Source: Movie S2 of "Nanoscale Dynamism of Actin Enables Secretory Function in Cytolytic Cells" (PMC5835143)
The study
The authors use live super-resolution microscopy to examine filamentous actin (F-actin) at the immune synapse, the contact that natural killer (NK) cells form with a target, and ask how it relates to release of lytic granules. Here the target is replaced by antibody-coated glass.

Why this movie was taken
It is part of the basic description of the synapse as it forms, without drug treatment. Cells of the human NK line NK92 express LifeAct-mEmerald, which labels F-actin, and are placed on glass coated with anti-CD18 (integrin) and anti-NKp30 (activating receptor). Imaging is TIRF-SIM, which shows only the part of the cell close to the glass. Left: raw reconstructed movie, F-actin bright. Right: the same movie filtered and colour-inverted so that dim structures can be seen, F-actin dark. One image every 10 s; the printed clock runs from 0 to 600 s. Whether 0 s is exactly first contact is not stated. Scale bar 5 µm.

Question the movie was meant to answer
How is F-actin arranged across the area of contact with the glass, including its centre and edge, and how does this change over time?

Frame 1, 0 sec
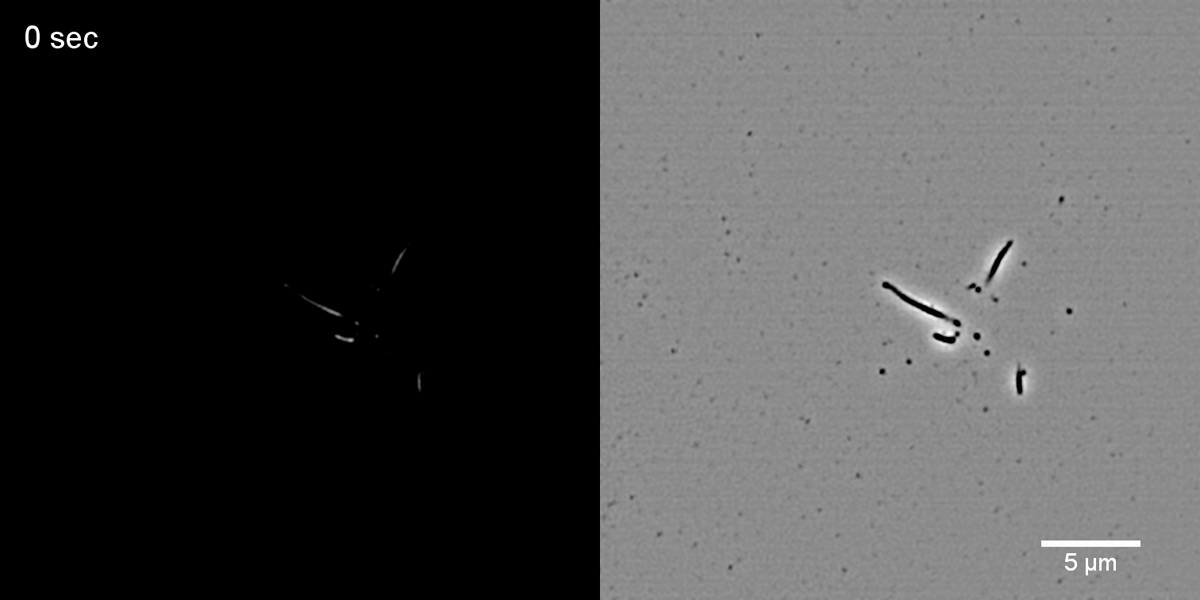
The NK cell is only beginning to touch its surrogate target, through a few slender actin-filled protrusions. LifeAct-mEmerald labels separate F-actin rods roughly 1 to 4 µm long, pointing outward from a common area, with a few small puncta between them and no continuous network. These are probably filopodia or microvilli lying on the glass while the cell body remains above the thin TIRF layer, so actin higher in the cell would go unseen. The puncta may be protrusion tips, though some of the faintest specks could be background brought out by the filter.

An NK cell kills by forming a synapse with a target, moving lytic granules to it and releasing perforin and granzymes. Here anti-CD18 engages the β2 integrins, such as LFA-1, that hold the cell to its target, and anti-NKp30 triggers an activating receptor. In other work, such signals drive Arp2/3-dependent branched actin assembly, which spreads the cell and builds a peripheral ring, while a finer central meshwork must leave gaps large enough for granules to pass.

The experiment asks how actin becomes arranged between centre and edge, and whether it keeps remodelling. At this moment neither region exists yet: there is no spread footprint, lamellipodial edge or central mesh.

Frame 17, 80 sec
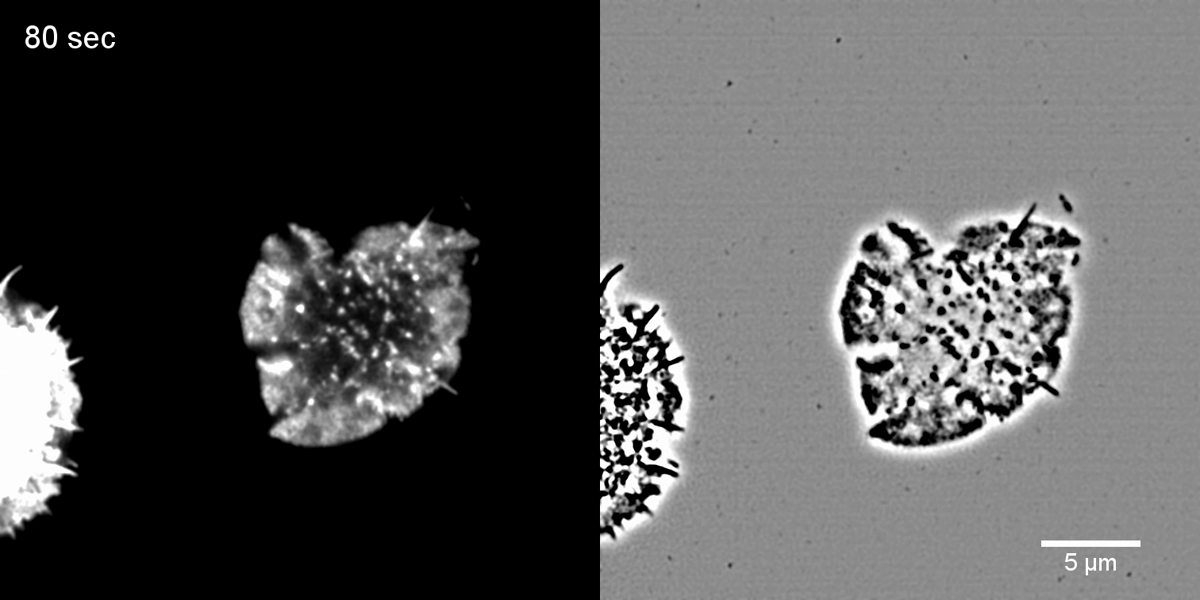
The NK cell has switched from probing with protrusions to spreading, and its synapse now has a distinct centre and edge. For about 20 s the protrusions held their places while small actin foci gathered between them. By 40 s these had become a compact patch about 3 µm wide, probably the cell body touching down. The fastest phase came after 60 s: broad actin sheets pushed outward 2–3 µm in 20 s, overtaking most of the protrusions and giving a footprint about 11 µm across. This fits integrin and NKp30 signals driving Arp2/3-branched lamellipodia, though neither is labelled. Clefts between the lobes suggest the sectors advance independently.

F-actin is denser in the outer band, while the centre is dimmer but studded with bright puncta. These could be newly nucleated foci or microvilli pressed end-on; the dimness could partly reflect membrane lifted off the glass. A second, much brighter cell has also landed, still edged with spikes.

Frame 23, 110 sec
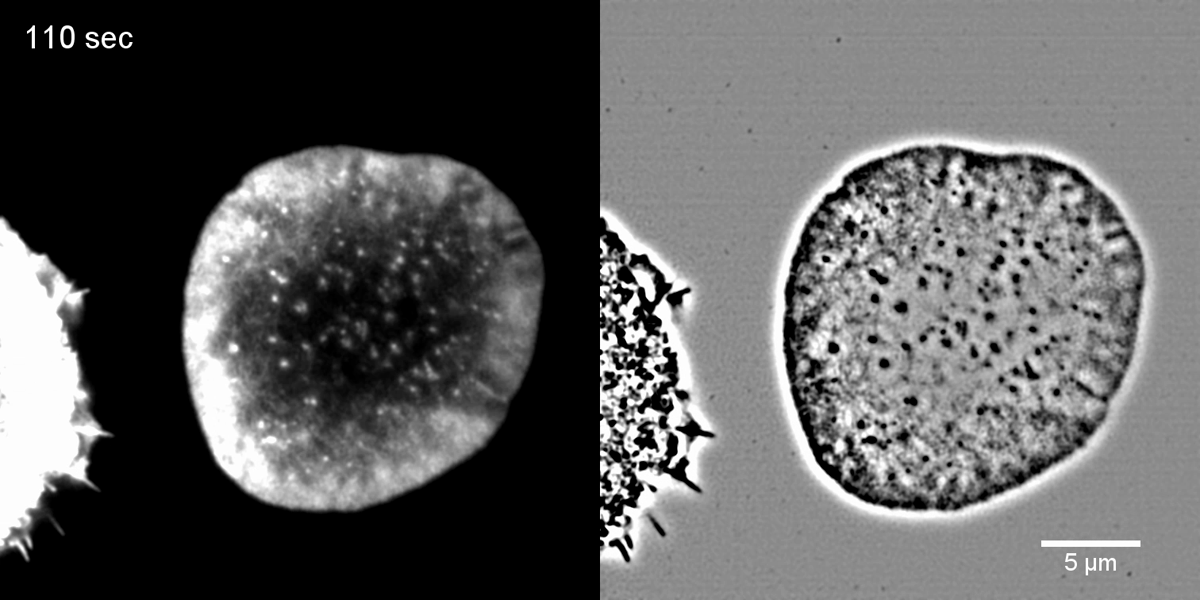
The NK cell has merged its separate lamellipodial lobes into one continuous front and is spreading in nearly all directions, which is how the peripheral actin ring of the synapse takes shape. The footprint grew from about 11 to 18 µm across in 30 s, its edge advancing roughly 0.1 µm/s. Neighbouring lobes sealed the clefts, the last ones closing after 100 s, and the outlying spikes were overtaken or absorbed.

The dense F-actin band, roughly 3–4 µm wide, travelled with the edge: places that were rim at 80 s now lie in the dimmer interior. This suggests actin assembles at the front, probably through Arp2/3, and is disassembled or thinned behind it. The band is densest on the side facing the second cell, for reasons unclear.

Centrally, puncta persist, now with faint fine strands between them. The centre therefore is not emptied of actin, and is at least partly within TIRF range, perhaps an early mesh. The second cell is still spiky.

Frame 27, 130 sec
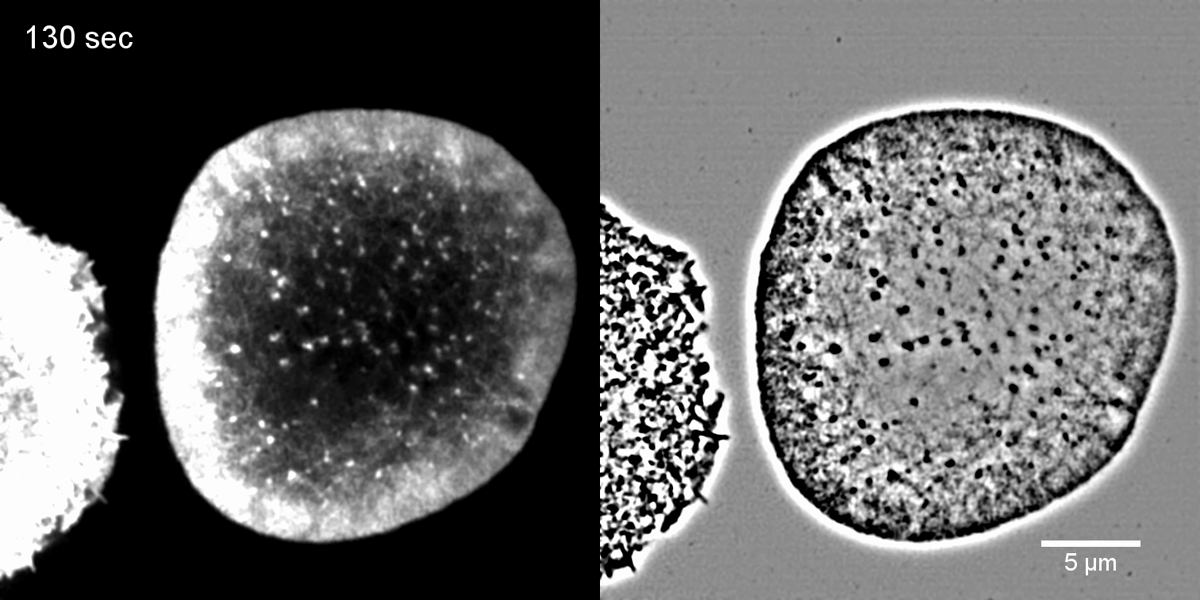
The NK cell is still widening its synapse on all sides, and its actin is sorting into a dense rim and a sparse but occupied interior. The footprint grew from about 18 to 21–22 µm, roughly 40% more area in 20 s. The front advanced 1.4–1.9 µm, about 0.08 µm/s, slightly slower than before. The indentation and most remaining radial clefts filled in, leaving a smooth, nearly round edge.

Several bright actin puncta held their positions on the glass while the rim moved outward past them. This supports assembly at the front with thinning behind, and suggests the puncta are anchored, probably at adhesive or receptor contacts, rather than carried by inward flow. Between them, fine strands now form a faint mesh just inside the rim, reaching weakly into the centre.

The rim stays densest facing the second cell. That cell is spreading too, filling in between its spikes, but a gap still separates them.

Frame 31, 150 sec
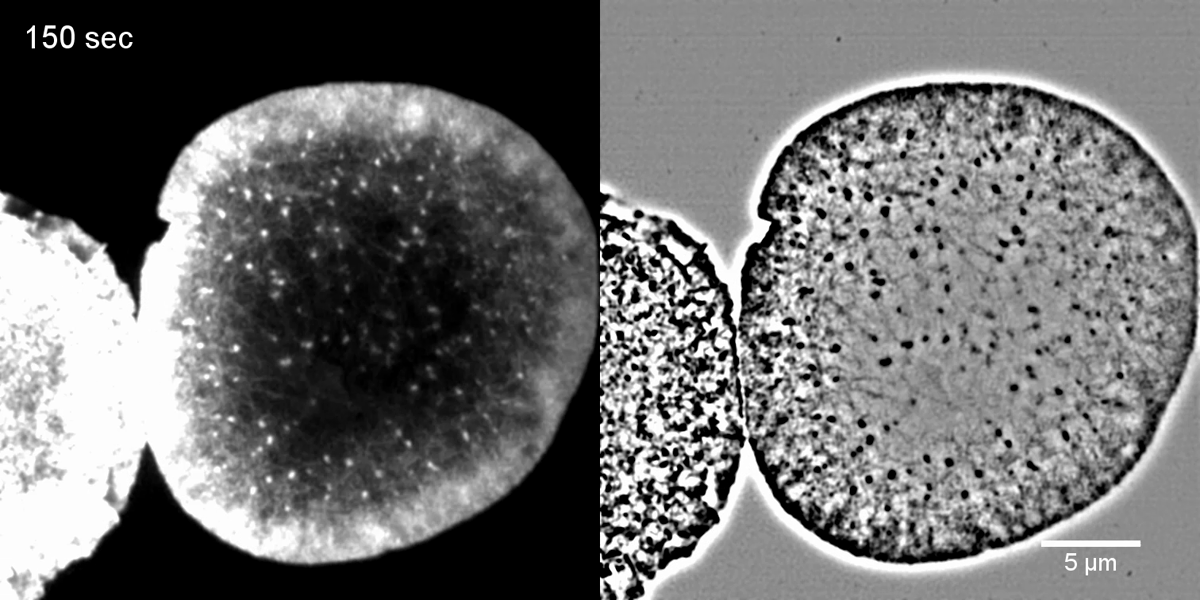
The NK cell is still enlarging its synapse, but more slowly, and its front has now met the neighbouring cell. The footprint grew to about 23–24 µm, some 20% more area in 20 s; free edges advanced roughly 1.1–1.4 µm (0.05–0.07 µm/s). On the neighbour's side, the gap closed from both directions, as the second cell replaced many of its spikes with a smoother front. Both fronts slowed as they met, and the filtered view still shows a boundary between them. A notch opened where the blocked sector joins the free front, as expected if sectors protrude independently.

Inside the rim, the fine mesh has become a broader, clearer zone, and thin, often roughly radial strands several micrometres long now reach into the centre. These could be bundles left behind by the lamellipodium or newly assembled, perhaps by formins. Some puncta stayed put, but several central ones dimmed or vanished, so anchored foci also turn over.

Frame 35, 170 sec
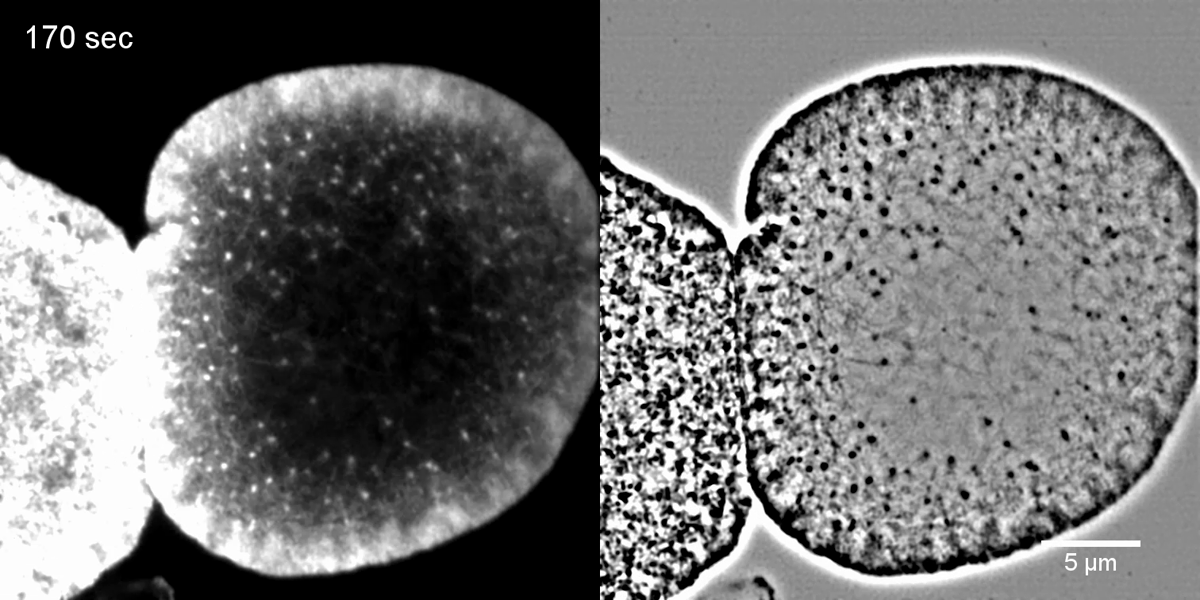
The NK cell's spreading is slowing unevenly while its centre loses many of its actin foci. The free edge opposite the scale bar advanced about 1 µm (0.05 µm/s), but the opposite side gained only about 0.5 µm. The two cells zippered along each other instead: their shared border lengthened from roughly 7 to 12 µm and stayed almost straight, so each probably blocks the other's protrusion. The notch persists beside it as the free lobe bulges past.

Central puncta have thinned markedly, while many in the surrounding zone kept both position and brightness, leaving the foci arranged more as a belt inside the rim. Because the belt and rim persist, bleaching alone is unlikely; local disassembly or membrane lifting could both contribute. Fine, often curved strands are still resolved centrally, so part of this region remains within TIRF range. Actin there is probably shifting from foci towards a sparse filament mesh, though whether the foci feed those strands cannot be told.

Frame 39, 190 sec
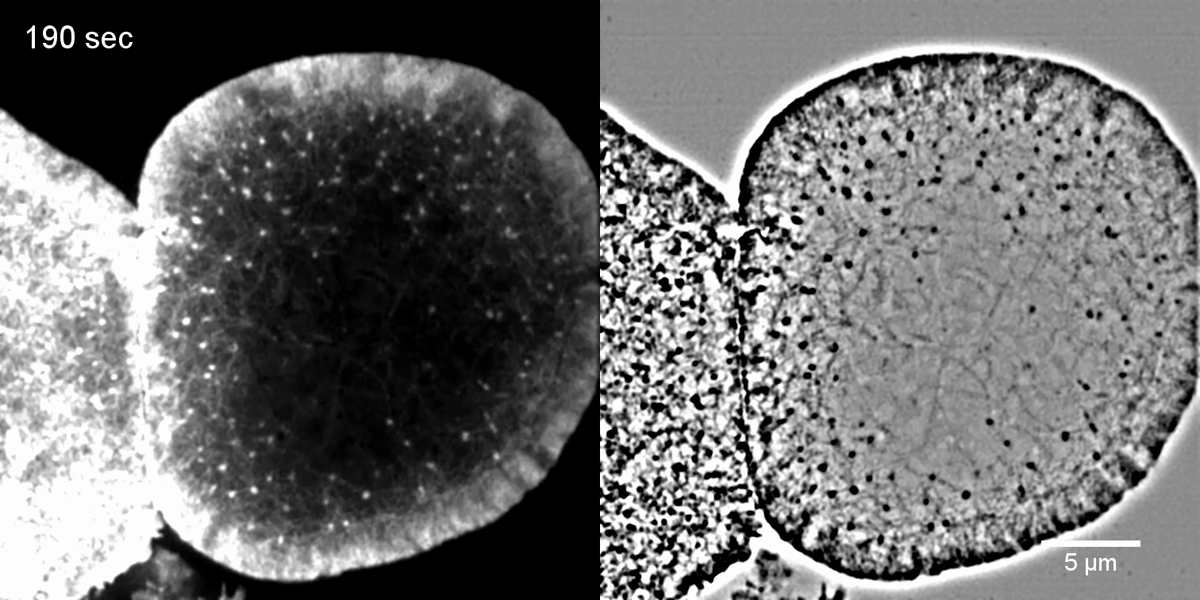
The NK cell's outward spreading is tapering off as its centre fills with a sparse mesh of actin filaments. The free edge advanced only about 0.6 µm on the side opposite the scale bar (0.03 µm/s) and 0–0.3 µm on the scale-bar side. The notch closed as the free lobe swung against the neighbour, lengthening their border from about 12–13 to 16 µm and leaving a small tangle of bright actin at the old cleft. A third, much dimmer cell, first glimpsed at 170 s, has landed beyond the scale-bar side. A gap still separates it from this edge, so the edge there is stalling without being blocked.

The dense band beside the neighbour narrowed, and the rim there dimmed, so actin disassembly or thinning may now outpace assembly; bleaching could add to the dimming. Elsewhere the rim shows radial ribs, perhaps bundles or folds within the lamellipodium.

Centrally, curved strands several micrometres long now cross and meet, visible faintly even in the raw view. Their crossing favours a network over simple radial remnants of the front, perhaps with formin-built filaments. Many belt puncta again held position, so rim, anchored foci and central mesh now coexist. Whether the gaps in the mesh would admit granules cannot be judged, since granules are unlabelled.

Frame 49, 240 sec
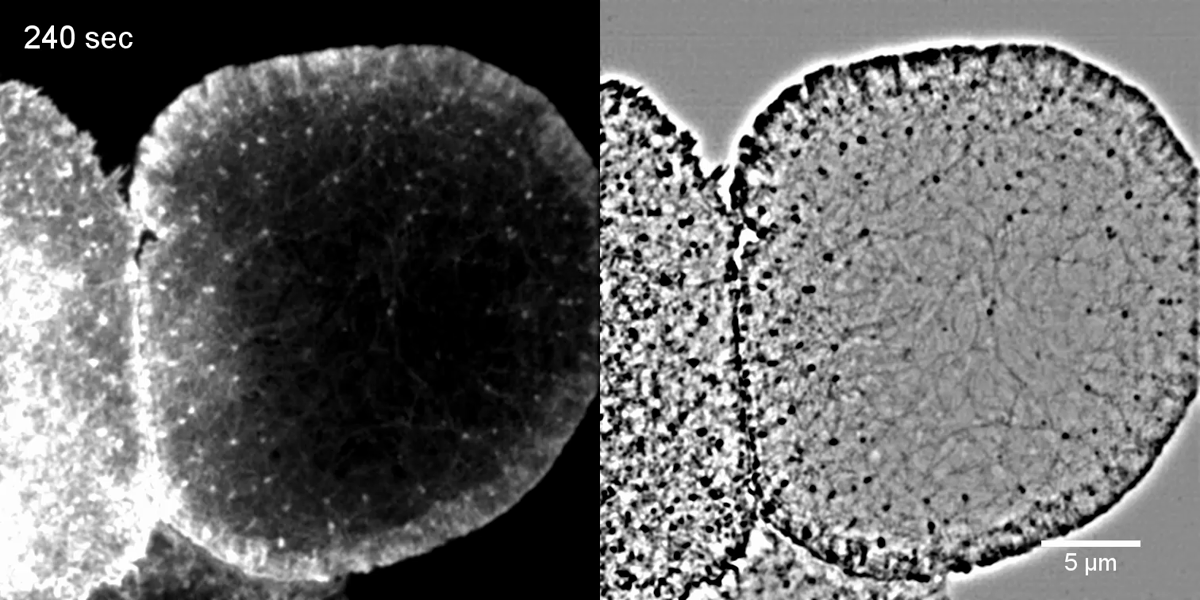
The NK cell has nearly stopped spreading and is now mainly remodelling the actin inside its synapse. In 50 s its free edge on the side opposite the scale bar gained only about 0.4 µm, and the scale-bar side hardly moved. The third, dimmer cell closed the gap to the scale-bar side by about 220 s and has spread along roughly 8 µm of it. That edge had already stalled, so this contact did not start the arrest. The rim narrowed on the scale-bar side while radial ribs became sharper around much of the edge, which may reflect slower Arp2/3-driven protrusion with more bundling or folding.

Centrally, curved, crossing strands now span nearly the whole interior and connect with the punctate belt. Their pattern changes within 10 s: thicker bundles reaching inward from the neighbour's side stood out at 220 s, then dispersed by 240 s. The mesh is therefore dynamic, though filament turnover and sliding cannot be separated. Fewer bright puncta remain in the belt.

The brighter neighbour first zippered about 2 µm farther along the border, then its free edge became serrated. A small cleft opened where actin had been tangled, so the cells abut without fusing.

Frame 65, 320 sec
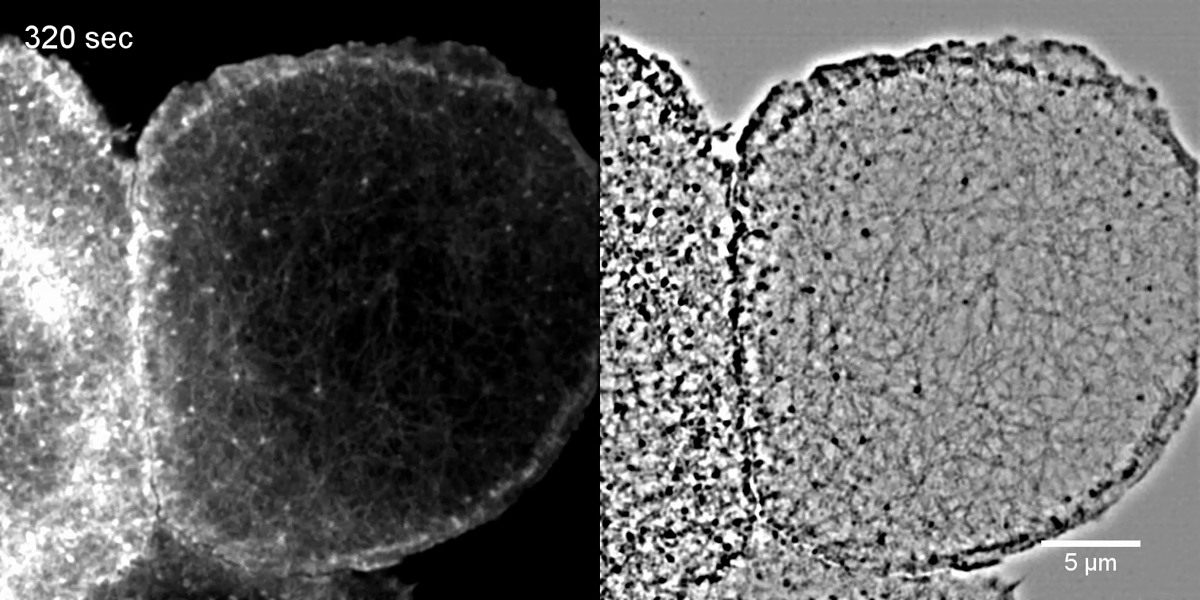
The NK cell has now largely stopped expanding and is shifting its synaptic actin from the rim towards an interior mesh. The free edge moved only a few tenths of a micrometre, yet the ribbed band, about 2 µm or more wide at 240 s, had narrowed to about 1.4 µm by 280 s and had become a thin margin of roughly 1 µm by 320 s. From 290 s, a dim, ruffled fringe about 1 µm wide lay outside a denser arc opposite the scale bar. This suggests weak local protrusion from a stalled front; the arc could be the old lamellipodial base or an actomyosin bundle, but myosin is unlabelled.

The centre's actin signal was lowest around 250–290 s and then rose two- to threefold by 320 s, as the mesh became denser and more even. Rim and belt puncta faded meanwhile, so bleaching cannot explain the shift. Strands radiated from a few central foci like asters, most clearly at 280–300 s. One focus brightened abruptly at about 270 s and held its place to 320 s as its star pattern became less distinct. Such foci may therefore nucleate or anchor filaments; in B-cell synapses, foci built by Arp2/3 are linked by formin-made filaments (PMC6917489). Neither protein is labelled here.

The cleft beside the brighter neighbour closed, but the boundary remains. The third cell has extended along roughly 12 µm of the scale-bar side.

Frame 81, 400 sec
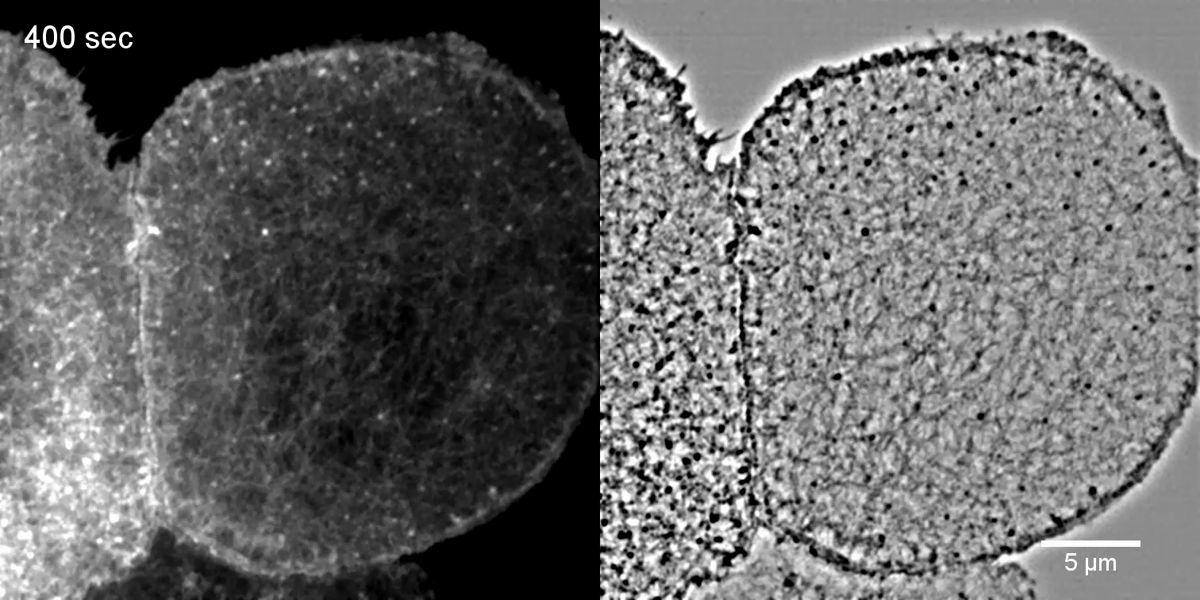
The NK cell has stopped spreading and is now adding actin across its interior within a nearly constant footprint. LifeAct signal in the centre more than doubled over 80 s, as did that in the surrounding mesh. Assembly is the likely cause, though membrane settling closer to the glass could contribute. The long strands around the dim centre at 320–340 s gave way to shorter, closely crossing ones. The centre was least distinct at about 340–370 s, when the mesh 4–6 µm out was only 1.3–1.4 times brighter; by 400 s the difference had returned to about 1.7 times, so the dim centre persists. Bright clumps with a few radiating strands appeared centrally at 380–400 s, but they are less clearly star-shaped than the earlier asters.

Actin puncta, which had been fading, multiplied mostly from about 370–390 s, mainly inside the edge opposite the scale bar. New foci argue for renewed local nucleation, perhaps at receptor or integrin contacts; at least one older focus held its place throughout.

The front still ruffles: a lobe beside the neighbour bulged at 340 s and subsided within about 20 s. Elsewhere the rim is a thin line, with some fringe remaining. Along the cell border, the thick actin band thinned into two fine parallel lines, probably each cell's cortex. The neighbour's free edge drew back slightly, exposing spikes about 1 µm long by 360–380 s, probably retraction fibres.

